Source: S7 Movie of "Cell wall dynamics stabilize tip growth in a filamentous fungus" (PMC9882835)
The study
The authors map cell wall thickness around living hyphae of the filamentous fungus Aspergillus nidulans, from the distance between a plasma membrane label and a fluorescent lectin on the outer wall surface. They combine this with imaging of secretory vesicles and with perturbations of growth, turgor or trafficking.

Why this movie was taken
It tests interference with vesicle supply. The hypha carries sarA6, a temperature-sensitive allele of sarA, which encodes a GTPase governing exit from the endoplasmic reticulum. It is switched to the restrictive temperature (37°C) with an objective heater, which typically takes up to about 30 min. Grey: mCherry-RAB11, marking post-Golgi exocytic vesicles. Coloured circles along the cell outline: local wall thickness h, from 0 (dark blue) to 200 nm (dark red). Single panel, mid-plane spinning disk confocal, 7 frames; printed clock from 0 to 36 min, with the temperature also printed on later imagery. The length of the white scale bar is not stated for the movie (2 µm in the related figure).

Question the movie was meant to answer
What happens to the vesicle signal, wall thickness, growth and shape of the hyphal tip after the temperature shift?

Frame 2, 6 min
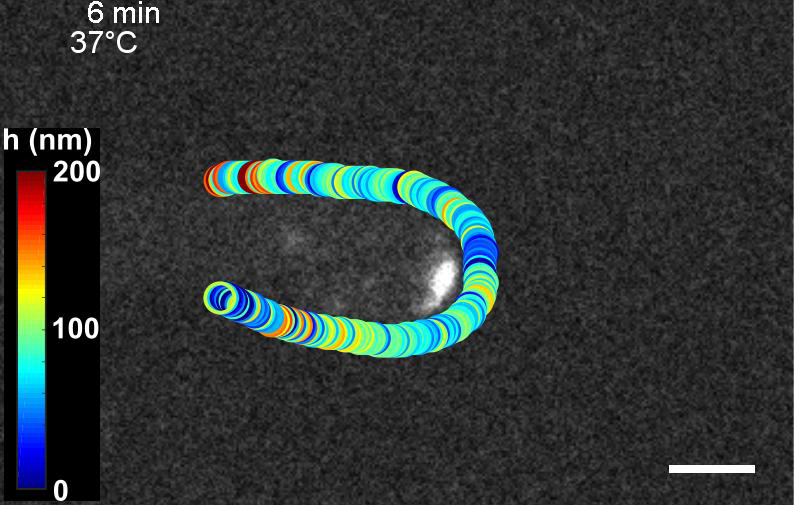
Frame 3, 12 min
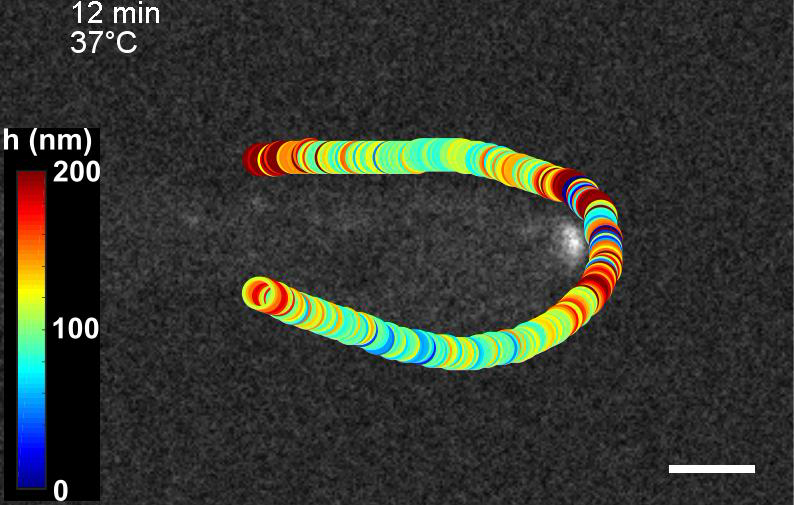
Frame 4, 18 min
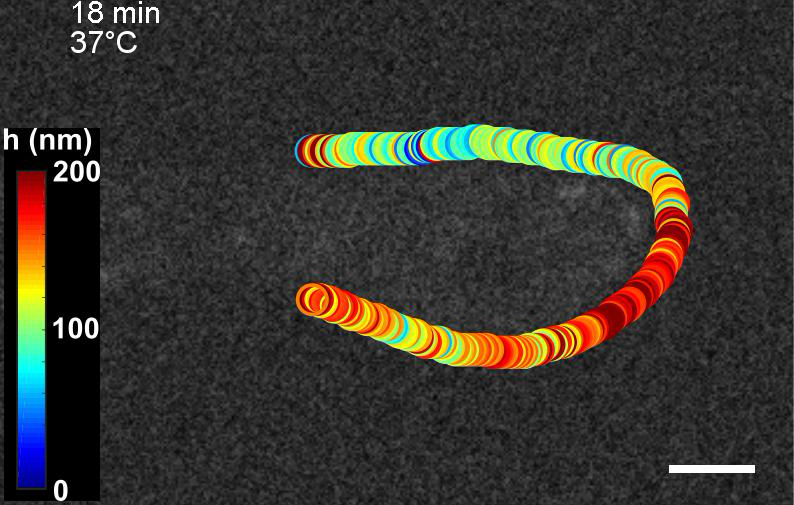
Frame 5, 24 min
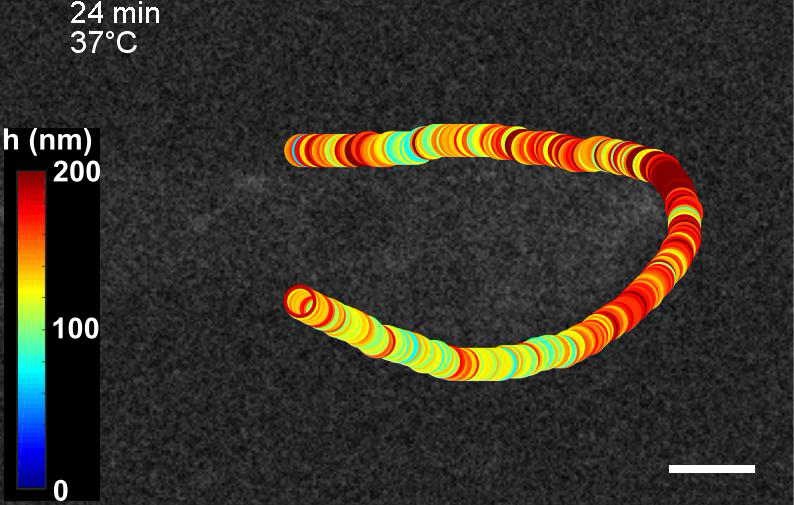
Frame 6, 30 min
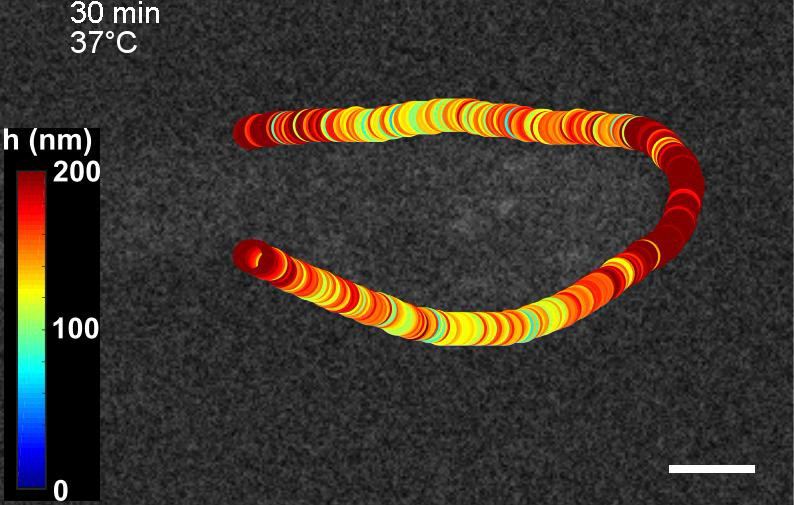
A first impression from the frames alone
Thickening starts on the shoulders around the remaining RAB11 cluster and reaches the wall beside it last. Seen: at 12 min both shoulders read mostly 120–200 nm, while the short stretch of membrane facing the remaining RAB11 cluster still mixes low and high values. At 18 min the shoulder nearer the remnant reads about 90–140 nm and the opposite one 150–200 nm. Once no focused cluster is left (24–30 min) the whole dome is thick. Inference: wall still receiving carriers may stay thin because fusion delivers loosening enzymes or keeps local stretching going, while wall that has lost delivery thickens at once. The thin zone would then mark the active exocytic zone, and thickening would close in as that zone shrinks. Uniform deposition on a non-stretching tip would not predict this order. The 12 min apical values are erratic and a channel shift could cause part of the side-to-side difference, so confidence is moderate.

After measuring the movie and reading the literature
Wall-thickening order around the vesicle cluster is unproven
When vesicle supply fails, this one fungal tip's wall thickens; one of seven frames hints that the wall beside the last vesicles lags behind, but it is the noisiest of 45 frames measured, the next frame looks skewed, and no other movie shows the lag.

Tests that would decide this (refitting raw, registered channels; other sarA6 hyphae) cannot be run. What follows concerns one hypha.

The movie shows what the authors say: the apical RAB11 cluster is bright at 0-12 min and nearly gone at 18 min, while the wall map moves from mostly below 100 nm to mostly above 150 nm. The question is whether the wall beside the remaining vesicles thickens last.

At 12 min there is a dip: 127 nm facing the cluster, with 164 and 154 nm beside it, the lowest 1% of same-sized windows. This is the best evidence for the claim. Yet it depends on centring; around the geometric pole the lower side is no thicker (140 against 132). The dome in this frame is also the roughest of 45 frames from four movies, with 14% of short steps above 80 nm, within distances below the method's 500 nm resolution. Another low patch sits away from the cluster. I infer unstable fits; the movie cannot show the cause.

At 18 min the shoulders differ, but so do the rear flanks, far from the cluster (108 above, 156 below), and the skew reverses at 24 min. Correcting by the flanks cuts the shoulder difference from 49 to 15 nm. This assumes the flanks are truly alike, which is untested. The weak vesicle remnants at the pole face thick wall at 18 and 24 min, so the rule holds in 1 of the 3 frames that bear on it.

Other movies (0 of 3) do not show the order. With sorbitol, wall facing a bright cluster is thinner in 5 of 5 frames beforehand and again on regrowth. That favours a thin expanding apex and is partly against my reading; but the cluster-facing wall thickened first on arrest, not last. With benomyl, wall facing a bright cluster is already thick at 9 min, and the pole stays relatively thin in 5 of 5 frames after the apical cluster is lost. Wild-type contrast is small and inconsistent.

The paper shows this hypha in Fig 5H without the 18 min frame, averages eight cells over time, and credits synthesis outlasting expansion, which would also let an initially thin apex fill in. Calibration was periodic, so frame-wise offsets are possible. S6 Fig could not be opened. I judge the order mostly a measurement effect (65%), a real thin apex filling in next (22%), and the proposed local delivery effect unlikely.

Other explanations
1. Real thin apex present beforehand that fills in as expansion stops (about 22%). For: pole 43 nm at 0 min; tips average 13% thinner than sides. In S5 wall facing the cluster is thinner than its neighbours in 5 of 5 pre-sorbitol frames (by 8-48 nm), about equal (0-5 nm) in 4 of 4 frames at 1-7 min, and thinner by 14-43 nm at 11-17 min. Against: with fixed windows at the S5 pole, it stays thinner than both sides in all 6 frames from 1 to 11 min, so the contrast does not simply vanish with the cluster; in S2 the difference is only -15 to +9 nm over 16 frames.
2. Proposed mechanism, residual delivery keeps wall thin (about 8%). For: the 12 min dip and the S5 covariation. Against: benomyl at 9 min has a bright cluster (200 units) facing 162 nm wall, and the pole remains thinner than both sides in 5 of 5 later frames without an apical cluster (94-113 against 121-182 nm); at 18 and 24 min here the remnant faces thick wall; in S5 at 1 min the cluster-facing wall rose 82 to 115 nm while neighbours barely changed. Mechanism (enzymes, stretch) was not measured in any movie.
3. Bleed-through or background shifting peaks at the cluster (about 5%). For: the dip's position. Against: at 6 min the peak faces about 100 nm wall. Untested without raw channels.

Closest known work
PMC9882835 (opened; source, nearest): same hypha in Fig 5H, vesicle loss with thickening, and RAB11 zone width close to the thickness-gradient width (Fig 3D). Left as new: only the claimed order beside residual vesicles, which is not established. PMC4618311 (opened, returned passage only; fission yeast): wall mechanics and exocytosis shape growth domains; the passage held no local thickness against secretion loss. PMC5371762 (abstract opening only, not opened; lily pollen tubes): secretion anticipates growth; no wall map. The group's earlier yeast thickness work was not found in the searches, so not compared.

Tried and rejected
Rigid shift as the sole cause at 12 min: rejected, flank-based y shift only -6 nm and the dip is central (though fading on the lower side when centred on the pole). A steady RAB11-h rule: rejected; frame-wise raw dome r is -0.58, +0.39, -0.20, +0.13, +0.80, -0.39, -0.03. In S5, raw r is negative in 14 of 14 frames, but after removing the shape trend it is weak and within the circular-shift spread in most frames. Mapping wall from 12 to 18 min: the upper shoulder goes 199 to 111 nm for all shifts tried, but contours lie about 0.6 um apart there, so nearest-point matching is loose and part of the drop could be stretch or the 18 min skew; I no longer lean on it. Tip motion between channel exposures: about 1.6 um in 6 min, 4-5 nm per second; timing not found. Automatic detection failed in the last S2 frame and misplaced the post-benomyl cluster or pole; the benomyl pole was re-measured at the leftmost point.

